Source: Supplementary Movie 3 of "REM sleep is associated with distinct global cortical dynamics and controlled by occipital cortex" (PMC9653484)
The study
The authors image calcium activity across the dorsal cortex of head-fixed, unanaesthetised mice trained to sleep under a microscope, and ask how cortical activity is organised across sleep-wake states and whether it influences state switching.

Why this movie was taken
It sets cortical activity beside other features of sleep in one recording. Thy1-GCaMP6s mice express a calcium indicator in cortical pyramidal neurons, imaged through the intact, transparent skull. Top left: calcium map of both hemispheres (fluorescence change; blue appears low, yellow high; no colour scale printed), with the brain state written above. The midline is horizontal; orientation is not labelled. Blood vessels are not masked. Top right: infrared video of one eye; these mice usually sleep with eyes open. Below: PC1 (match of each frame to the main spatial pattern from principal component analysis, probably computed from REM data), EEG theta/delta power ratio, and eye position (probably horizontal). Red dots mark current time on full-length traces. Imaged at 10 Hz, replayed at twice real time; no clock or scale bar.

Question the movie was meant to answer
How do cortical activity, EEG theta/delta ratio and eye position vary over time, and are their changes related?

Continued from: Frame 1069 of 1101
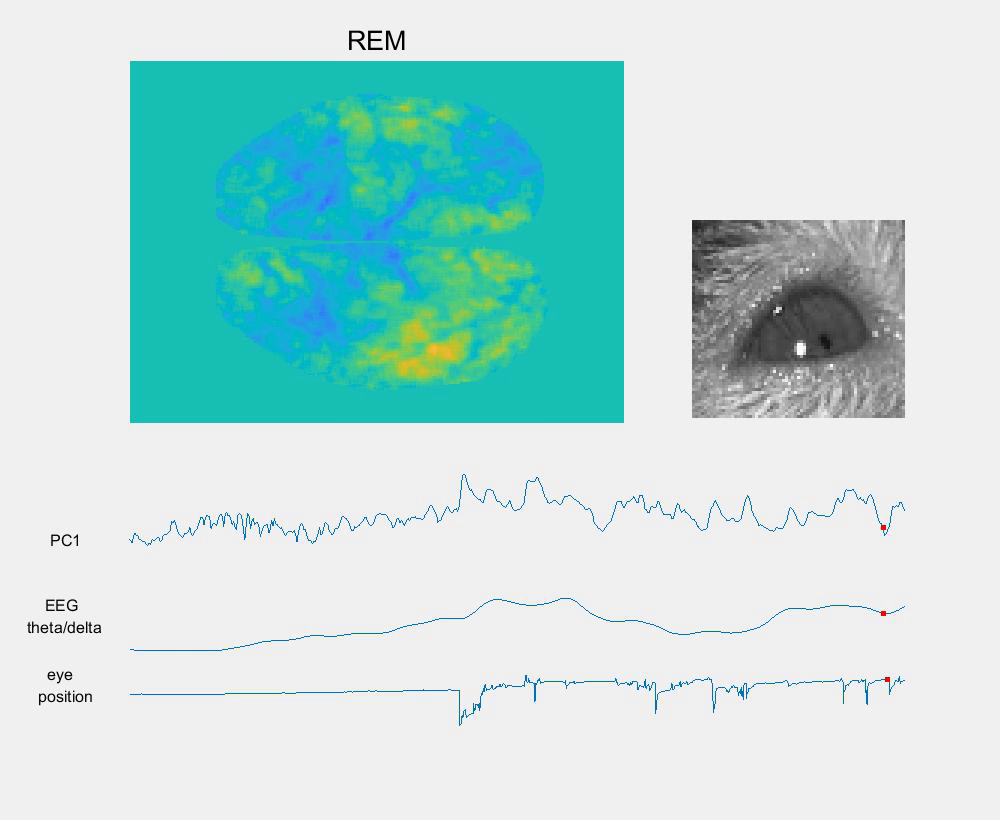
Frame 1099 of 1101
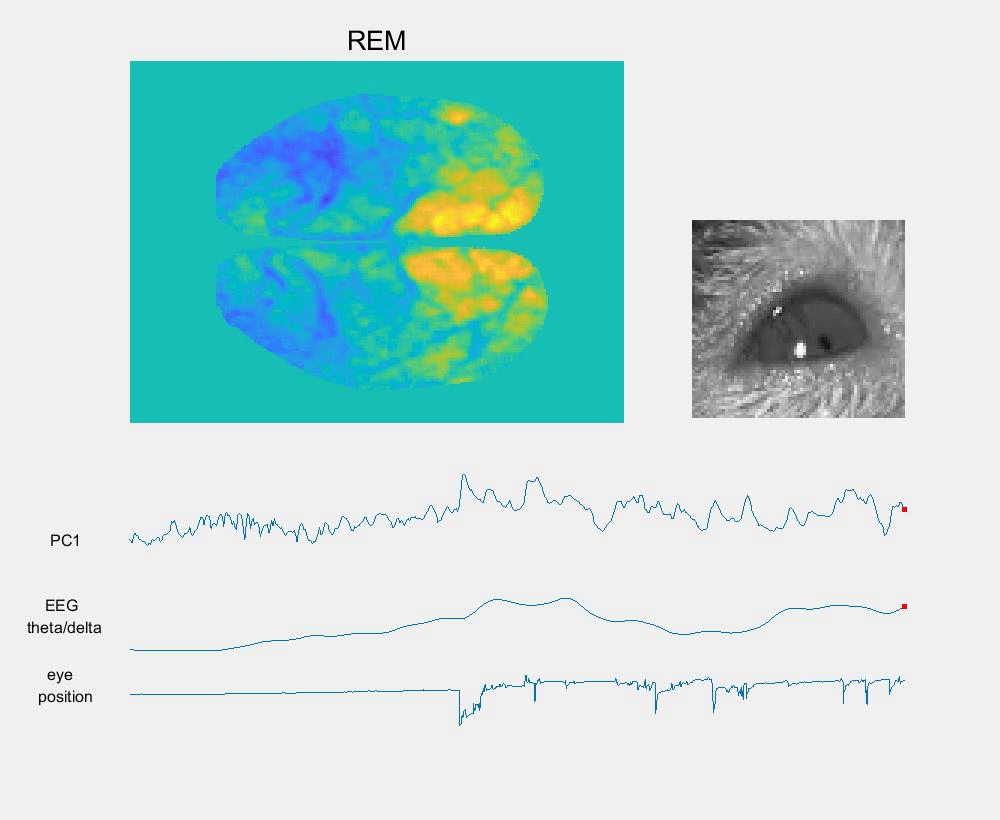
The REM cortex rebuilds its retrosplenial core within about 1.5 s of the collapse, following the sequence of an earlier restart. The one-sided lateral activity gains a strong partner within 0.5 s, so its asymmetry was only a lead and a shared input probably recruits both sides. Posterior cortex is then at its lowest. Faint retrosplenial activity returns in the hemisphere opposite the lateral lead, and both cores become intense over the next 0.5 s as frontal signal drops. Lateral spread toward probable visual cortex is broader in one hemisphere and fades before the core eases.

PC1 rises from its trough and plateaus. An eye jump with a lid movement falls at that trough, about a second before the cores become intense, the same order as in most earlier pairings. Shared brainstem drive could therefore prompt the restart, although surges that built with a steady eye show that a visible jump is not required. Theta/delta recovers only gently. The recording closes in REM with a small pupil. REM here sets a posterior-dominated regime in which eye and face movements are often followed by a cortical surge, while the smoothed EEG follows the state rather than each surge; the exit from REM is not shown.

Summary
Pyramidal neurons across dorsal cortex are active in shifting regional patterns, while subcortical circuits probably set the sleep state. For about the first 36 s the mouse is in NREM. Activity moves among frontal, central, lateral and posterior areas, usually paired across hemispheres but sometimes one-sided, and the eye is still. Brief posteromedial episodes, probably retrosplenial, appear near 6, 24.5, 28 and 30 s. The REM label begins near 36 s, and by 45 s, after a lapse near 44 s, the retrosplenial core dominates. The first large eye movement comes near 46 s and the strongest surge near 47 s. Surges then recur, including near 57, 69, 83, 88 and 101 s, some spreading into probable visual cortex. The core falls to the cortical average around 66, 81 and 107 s and rebuilds within seconds, so it need not lead throughout REM. The cortex-wide signal has been taken out of the map, so low areas are below average rather than shown to be silent, and frontal lows during surges are partly built in. The pupil shrinks over the first 25 s and stays small. The movie ends in REM at 110 s.

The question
Yes in part. All three measures change between NREM and REM, but at different speeds. Theta/delta leaves its floor near 13 s and climbs for tens of seconds. PC1 rises unevenly, and the eye stays still until about 46 s, after retrosplenial activity has built (frame 451). Within REM, eye and lid movements are linked to the cortex: after most of the ten clearest movement clusters PC1 rises, on average peaking about 1.2 s later, far more than after random times (frames 461–472, 555–568, 823–831). The link is not obligatory: surges also build with a steady eye (near frames 967 and 1003), and jump size does not set surge size (frame 741). Shared brainstem drive is a candidate; pontine waves in mouse REM accompany synchronous brainstem firing (PMC6996931). Theta/delta tracks the state more than the surges (correlation with PC1 about 0.7 overall, 0.2 within NREM and 0.45 within REM) and falls from about 62 to 78 s without REM ending. Its smoothing would hide events such as the roughly 2 s theta accelerations of phasic REM, known in rats (PMC8219679). One REM episode cannot establish cause, and the state label is probably partly based on EEG.

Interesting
Two restarts (66–69 and 107–109 s) share a sequence: one-sided lateral activity, a bilateral lateral pattern, then retrosplenial recruitment. A restart near 82 s does not. A common thalamic or cortical input could restart the core. Confidence is low with two of three examples. Align many pauses across mice, then silence lateral cortex during them.

After the facial twitch near 86 s, one hemisphere forms a compact caudal patch, perhaps whisker cortex, which grows after the eyelid reopens (frames 865–874). It could be sensory feedback from the twitch. Confidence is low from one event with unfilmed whiskers. Film both whisker pads, map barrel cortex and block sensory input.

During REM, vessels darken relative to the tissue around them slowly, deepening for about 4 s after the first surge peaks and reaching their darkest near 74–75 s, after frontal tissue has recovered. Blood flow probably follows and outlasts the neuronal surges. Confidence is moderate for a vascular contribution and low for its effect on the tissue signal; the abrupt frontal drops are better explained by subtraction of the cortex-wide signal. Record a haemodynamic reference wavelength or GFP controls, with frontal electrodes.

